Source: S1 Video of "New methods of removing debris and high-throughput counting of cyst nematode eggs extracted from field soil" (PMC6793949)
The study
The authors develop ways to clean and count eggs of the soybean cyst nematode, Heterodera glycines, extracted from field soil. Eggs and similar-sized debris are separated by density gradient centrifugation in OptiPrep, then counted by software from filter-paper scans or from lensless videos.

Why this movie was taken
It shows the unprocessed recording from the lensless setup. Interface-layer liquid from a sample cleaned with 50% OptiPrep, containing eggs and debris, is pumped at 1 mL per hour through a flow channel cut in double-sided tape, with a central imaging chamber (by design 2.1 × 2.4 × 0.2 mm). An LED behind a 100 µm pinhole lights the chip and a bare CMOS sensor records it without a lens. The picture is a single greyscale view with no fluorescent marker; objects appear as interference (holographic) patterns, not focused images. No clock or scale bar is printed; the paper gives 1 frame per second for the related reconstructed video, so the timing here is unsure. Many frames in the file are repeats.

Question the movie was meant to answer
What do the contents of the flowing sample look like in the raw recording, and how do they move through the chamber?

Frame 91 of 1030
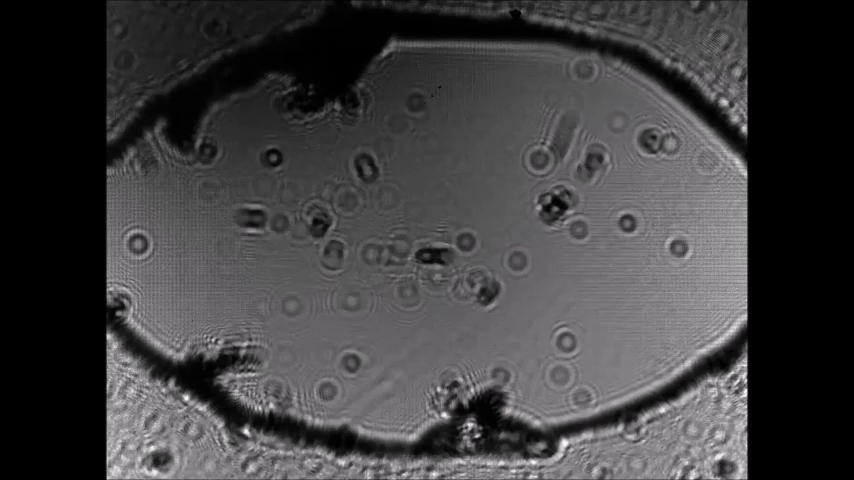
The system is a suspension of soybean cyst nematode eggs and the soil particles that escaped cleaning, carried by pumped liquid through a shallow chamber. *Heterodera glycines* eggs normally lie protected inside the cyst, the hardened body of the dead female, and survive there in soil. Each is an oblong capsule roughly 0.1 mm long, whose tough, chitin-containing shell encloses an embryo or a coiled juvenile. Eggs cannot swim, so any travel should come from flow and settling. They reach this sample because they are less dense than 50% OptiPrep and collect at its interface while heavier mineral grains sink; organic debris of similar density comes along. The recording tests whether shape and movement can tell eggs from this remainder.

At this moment the chamber holds a sparse, mixed population. A few compact, oblong bodies, such as the dark one near the centre and the tilted one up and to its left, are plausible eggs, whereas the irregular clumps are more probably debris. Many small round ring patterns probably mark tiny particles or specks fixed to the chip. Diffraction enlarges and blurs every outline, so neither identity nor developmental stage is certain. Ragged material along the wall could obstruct flow locally, but one frame cannot show which bodies are moving.

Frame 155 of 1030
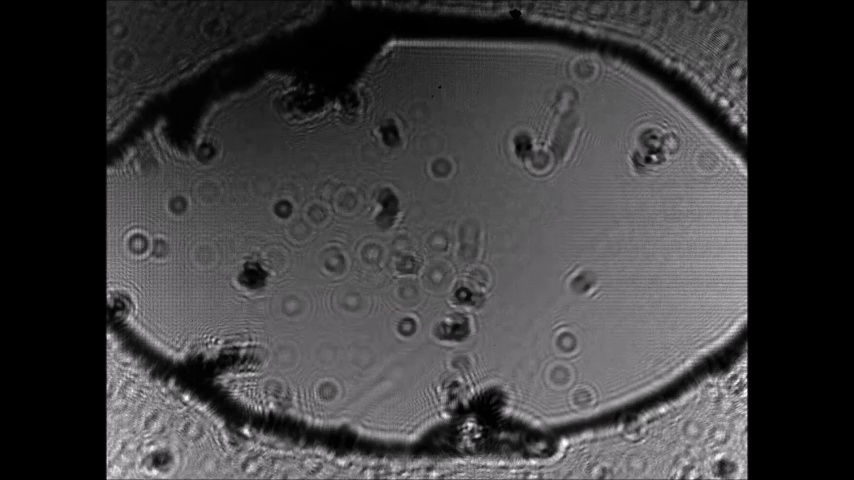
The pumped liquid is carrying the suspended eggs and debris through the chamber, and fresh material replaces what leaves. The tilted oblong body noted earlier, a plausible egg, travels steadily towards one narrow end, turns nearly upright and is gone before the current frame. It stays compact throughout, as a stiff shell would. Near the outlying wall it covers only about half the distance per recorded image that mid-chamber bodies do, and such a difference in speed produces shear, which probably turned it; no wriggling or hatching is apparent. Irregular clumps drift the same way, so direction of travel alone does not separate eggs from debris.

Many pale rings and the faint rod beside one of them hold their places as other bodies pass over them, so they are probably stuck to the chip. This supports the earlier reading in part, but some small dark rings do travel and must be suspended particles. The material along the wall stays put and has not blocked flow. The film's title card states tenfold speed, and a new image appears about every four frames. Mid-chamber bodies cross the view in roughly ten images, so about ten seconds if the paper's one image per second applies here.

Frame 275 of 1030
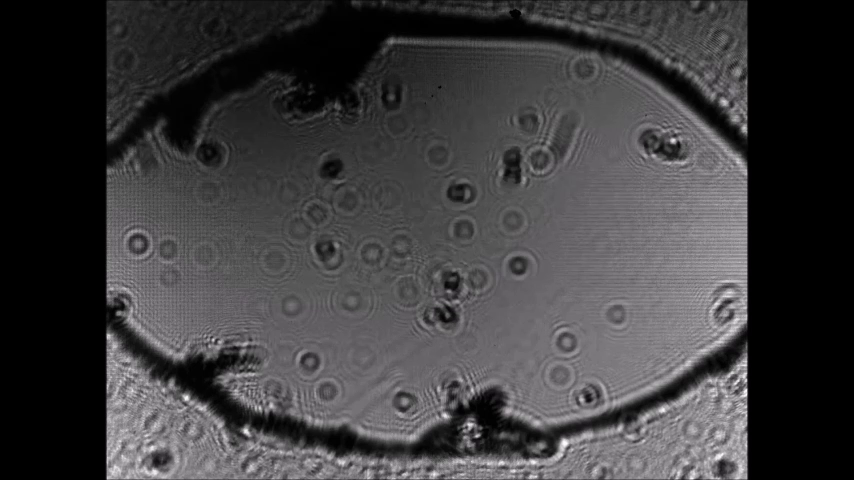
The pumped liquid keeps replacing the suspended eggs and debris, but some material is now being retained. Near the outlying wall, beyond the faint fixed rod, a granular body comes to rest against a darker one already held there, and the pair stays put while other bodies pass. Later a second body holds its place beside the opposite wall, and a third at that wall's narrow end. Soon afterwards a dark body drifts into mid-chamber and stops, a smaller particle joins it, and the resulting clump is still there now.

Flow is slowest at the walls, so particles that drift or settle there can probably stick to exposed tape adhesive or to earlier deposits. The clump sits far from any side wall, so the chamber's floor or ceiling probably holds particles as well. These captures are more likely debris than eggs, though the holograms cannot settle it.

The mobile population swings between sparse and crowded, so the suspension arrives unevenly, perhaps through clumping or settling upstream. Several compact oblong bodies, plausible eggs, are among the latest arrivals in mid-chamber. They show no sign of hatching, and nothing suggests movement other than passive transport. The main flow stays open.

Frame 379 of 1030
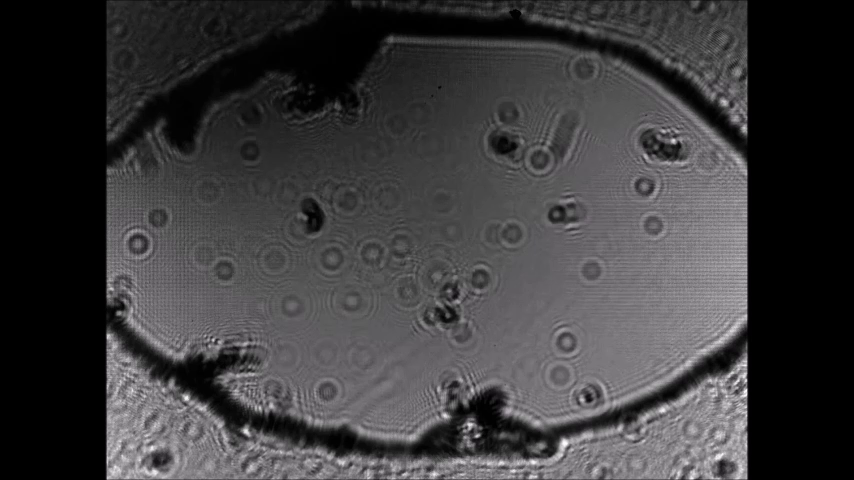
The chamber both captures and releases suspended material, so retention is partly reversible. A dark body comes to rest beside the fixed rod and stays there. Another body passes close to it without remaining, and the resting body now looks larger and more irregular, perhaps through accretion or overlap. Meanwhile, the body held at the wall projection is released, as is the one at the narrow end, so deposits do not simply accumulate. Weak adhesion probably gives way to fluctuating drag or collisions. The granular pair by the outlying wall persists, although several bodies briefly gather around it, and a small particle settles nearby and stays.

The mid-chamber clump also keeps its place throughout, which supports its being stuck to the floor or ceiling. Around it the flow continues, and the mobile population is replaced in crowded and sparse bursts. A newly arrived curved, bean-shaped body could be an egg, because its length and compactness fit, but debris or overlapping particles could look the same.

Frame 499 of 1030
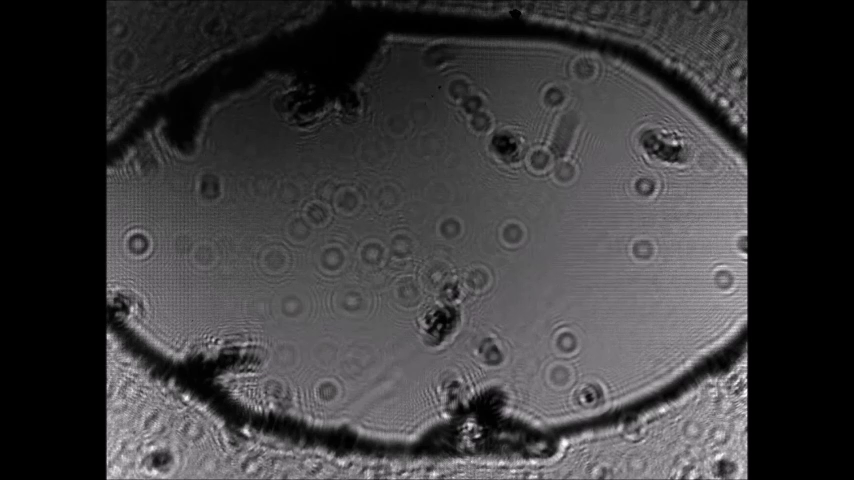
The chamber keeps its main retained deposits while the liquid renews the mobile eggs and debris around them. The bean-shaped body is carried steadily to the far end in about seven recorded images, turning as it goes and holding its shape, as a stiff egg would in passive transport. The authors' counting software, in its demonstration on this recording, tallies it as an egg, which supports that identity without proving it. At 1 mL per hour, the design dimensions imply an average crossing of about four seconds. Mid-chamber bodies here take roughly ten, at one image per second, so the flow is slower or the chamber larger than designed; bodies that persist much longer are probably attached.

The mid-chamber clump survives another crowded burst unchanged, but a large granular body has just drifted onto it. It looks too big for a single egg, even allowing for diffraction, and is more probably debris or an aggregate, although the software also counts it as one egg. The body beside the fixed rod meets an arriving particle, and afterwards looks rounder and denser, which favours accretion. Small particles also settle around it and by both ends of the rod, and stay. The remaining flow is sparse again, confirming uneven delivery.

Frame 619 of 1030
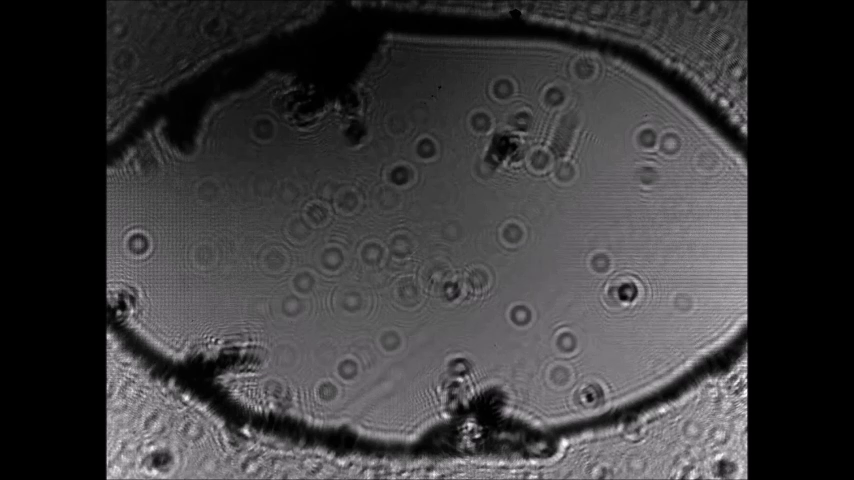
The flow now strips two long-held deposits, each just after a passing body reaches it. At the start, the large granular body leaves the mid-chamber clump together with the clump's dark lower part, and the two travel on as a joined, dumbbell-like mass. A smaller dark particle and a pale ring stay behind. Later, during a crowded burst, a broad rounded body drifts along the outlying wall onto the granular pair; the mass then tilts, shifts toward the narrow end and is gone. A neighbouring particle, which had caught a second body, leaves just before. Collisions and extra drag probably overcame weak adhesion, though gradual loosening may have contributed. Two small rings remain where the pair sat, either specks it had hidden or fragments left behind.

Capture continues too. Another particle lodges for a time at what is left of the clump and is released, and a compact dark body drifts into the open chamber downstream, stops and stays. The body beside the fixed rod now looks elongated: something has lodged on its downstream side over the last few images, and a passing neighbour overlaps it as well. No egg visibly hatches.

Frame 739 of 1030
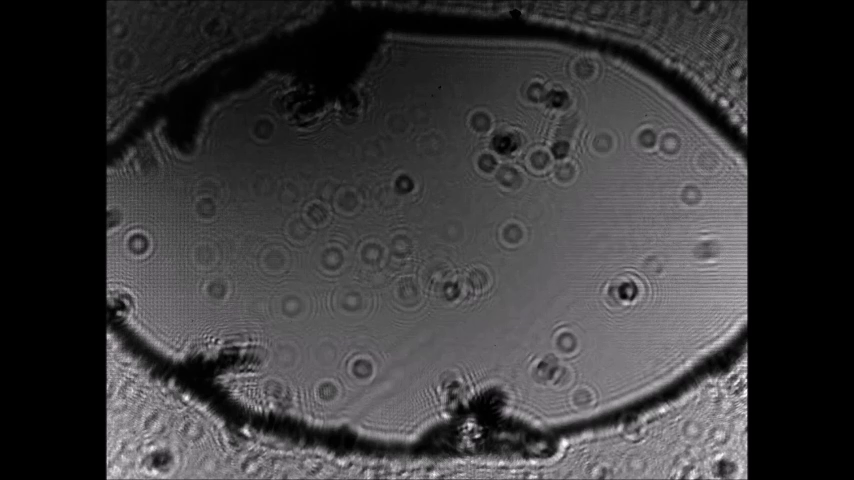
The chamber keeps trading its captured material, and new captures now cluster around the fixed rod, where bodies have lodged before. A dark, compact body drifts in early on, stops at the rod's wall-side end and stays. Later small particles lodge beside the long-held body and at the rod's inner end. Mobile bodies in this region cover only about half the distance per image that mid-chamber ones do, and that slower flow, together with surfaces roughened by earlier deposits, probably favours further sticking; a local patch of adhesive could do the same. The piece that had lengthened the long-held body comes away early and probably drifts past the rod, so that attachment was brief.

Release continues too. A granular body held near the opposite wall, past the debris mound, stays through more than half the interval, shifts slightly, and in the next image is farther along that wall on its way out, exposing a faint ring. No large body is seen striking it, so release does not always need a visible collision. The compact body downstream and the small remainder of the mid-chamber clump hold firm, while particles beside each come and go. The plausible eggs among the mobile bodies remain passive and visibly unhatched, so retention reflects surfaces and flow, and cannot by itself identify an egg.

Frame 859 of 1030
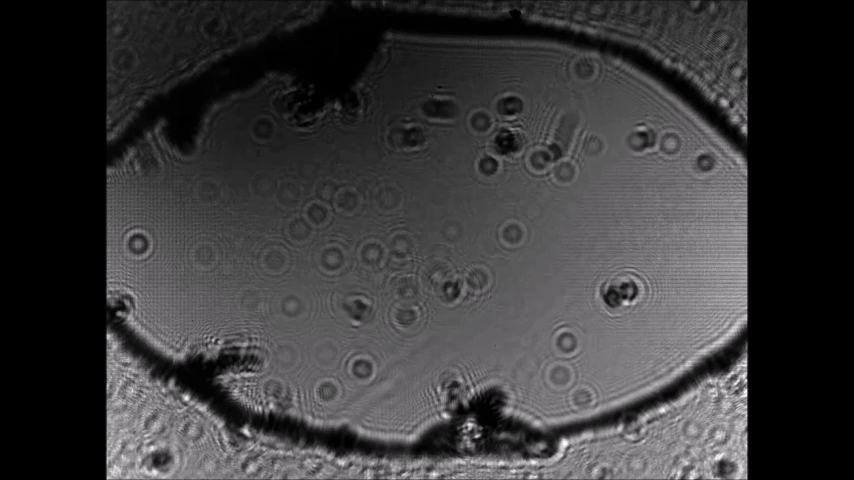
The crowded flow sends two aggregates in succession over the long-held body beside the fixed rod, and neither is caught. First, a passing dark body reaches the one held at the rod's wall-side end and both are gone an image later. A dark, knobbly mass then drifts onto the long-held body, stretches beyond it and moves on past the rod; after it has passed, the particle at the rod's inner end is missing. A second mass follows the same path, appearing briefly as a chain that reaches the rod. The long-held body stays in place each time. The masses keep moving at about the local flow speed, so they were probably sliding past or lying at another depth, and the losses beside them suggest that collision or added drag frees weakly held particles.

Smaller captures last longer. One body upstream of the rod and a small ring-like particle near the mid-chamber clump both arrive before the burst and survive it, and another body lodges beside the long-held one afterwards. The compact body downstream is still at its place, but a newly arrived neighbour now overlaps it. Such clumping would make any eggs inside hard to count separately.

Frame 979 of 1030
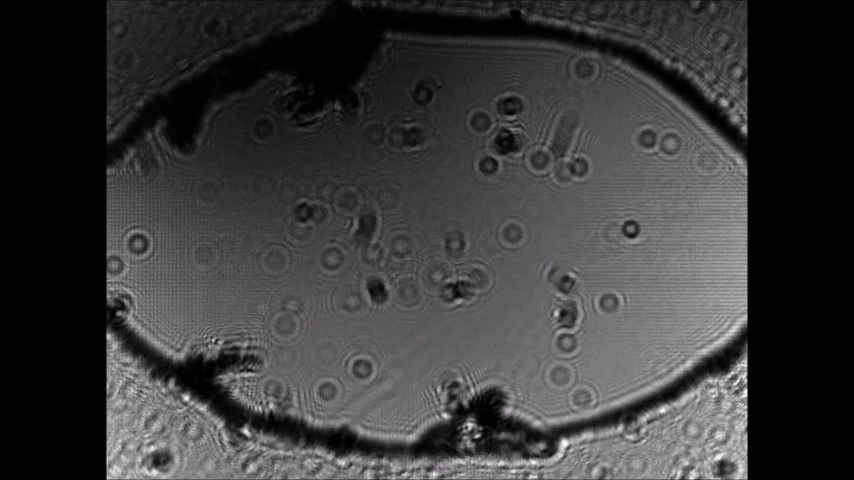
The flow first removes the compact body that had been held in the open chamber downstream. The neighbour that had just reached it and the held body are both gone within two images, so contact probably broke its hold.

A straight, slender body later crosses the small ring-like particle and the mid-chamber clump, and both are still in place once it has passed. The particle instead begins to drift slowly downstream only after an irregular body reaches it in the crowded burst that follows. Its slow start suggests rolling near the surface. Soon after, a compact body drifts in and lodges at the clump, which stays broader. Retained particles are thus traded by contact with mobile debris, while the slender body leaves no lasting change.

The slender body is far too elongated for an egg. If the chamber has its designed width, it is roughly 0.4 mm long, close to a second-stage juvenile, the worm-like stage that hatches from the egg (about 0.5 mm in water; PMC6929653). It could be an inactive or dead juvenile, or a plant fibre. It turns with the flow, and any bending is too slight to show active movement.

Beside the fixed rod, the long-held body and several neighbours withstand the nearby passage of another dark aggregate, so this cluster is comparatively firm. Compact, plausible eggs among the latest arrivals show no visible hatching.

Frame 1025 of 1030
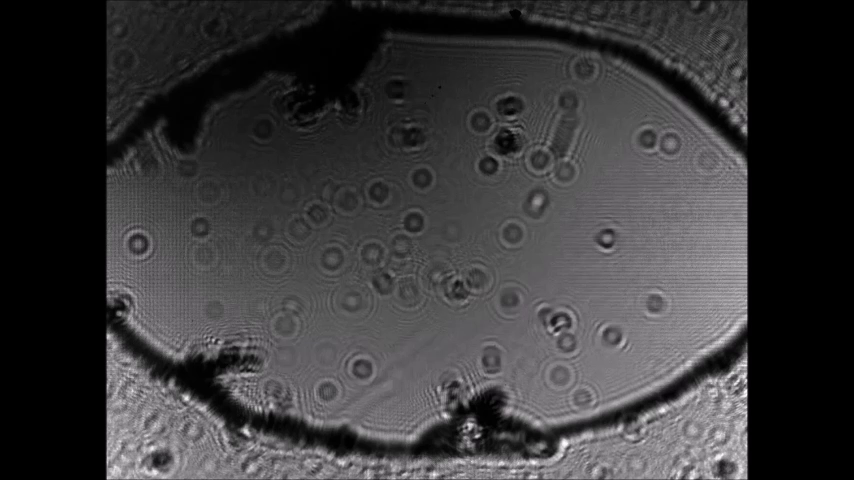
The flow now carries plausible eggs past the surviving deposits without adding much to them. A dark, compact oblong body drifts onto the mid-chamber clump, thickens it for about two images and then continues just downstream, so it was held only weakly or slowed as it passed over. The clump narrows again after an irregular body has passed across it, which suggests that the material gained earlier was loosely attached and has been stripped off. A curved body, possibly an egg, passes close to a fixed ring without lodging, probably at another depth.

The long-held body beside the fixed rod and its close neighbours stay put, whereas a small particle at the rod's inner end leaves. The compact body downstream is absent, so early attachment or survival of crowding does not guarantee lasting hold; the position of the rod cluster, in slower flow toward the outlying wall, probably helps it. The last arrivals are mostly small particles, with a few oblong bodies among them. None visibly hatches. In other work, an *H. glycines* embryo takes about 172 hours to become a juvenile (PMC5225516), far longer than any crossing.

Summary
Pumped liquid carries soybean cyst nematode eggs and similar-density soil debris one way through a shallow chamber, whose surfaces catch and release some of them. Mid-chamber bodies cross the view in about ten recorded images; near the outlying wall they move at about half that pace. Plausible eggs stay compact, oblong and passive throughout, and some turn, probably in shear. Crowded bursts alternate with sparse spells.

By frame 275 a granular pair is held near the outlying wall and a clump in mid-chamber. A body beside the fixed rod is held from about frame 283 to the end. Several releases follow contact with passing bodies: a granular body carries off the dark part of the clump just after frame 499, a rounded body reaches the pair before it is swept away near frame 597, and a neighbour touches the compact downstream body at frame 859, after which both are gone. Two aggregates pass over the rod cluster between frames 793 and 821 without sticking. A slender body crosses mid-chamber at frames 929 to 955. No hatching is visible.

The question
The movie answers it fairly well for movement and partly for contents. It shows a mixed suspension: compact oblong bodies that may be eggs, irregular clumps, tiny particles and occasional slender material, all drawn as overlapping diffraction patterns (frames 91, 275 and 1025). Most travel passively in one direction and in uneven bursts, while others stick temporarily or to the end. Eggs and debris share the same transport, so movement separates suspended from attached material but does not identify eggs. Shape suggests eggs without confirming them. The authors' reconstruction of the same recording sharpens the bodies, and its software has counted 32 eggs by the point where this movie ends. One of these is the large granular body of frames 491 to 499, which looks like an aggregate, so the count is an estimate. The title card gives tenfold speed and a new image comes about every four frames, so paths can be followed between images; absolute speed still depends on the recording rate and the true chamber size.

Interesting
1. Small particles accumulate on the chip. Several rings absent at frame 91 are present at frames 619, 859 and 1025 in the same places. They could be fine soil or organic matter fouling the surfaces. I am fairly sure of the accumulation, not the composition. Test by flowing egg-free soil extract through coated and uncoated chips, then examining deposits microscopically.

2. Some aggregates enter already assembled and move as units (frames 491 and 793 to 821). Residual gelatinous egg-mass matrix or cyst fragments might bind eggs to debris, but settling or adhesion upstream could do the same. I have low confidence in a biological glue. Test by staining aggregates for matrix and chitin, and comparing gentle enzyme or detergent treatment.

3. The slender body (frames 929 to 955) is roughly 0.4 mm long if the chamber has its designed width, close to the size of a second-stage juvenile. It might be a dead or inactive juvenile that reached the egg fraction, or a plant fibre. My confidence is low, because only slight curvature is seen and no active bending. Test by imaging live and dead juveniles and root fibres in the same chip, with focused microscopy as reference.

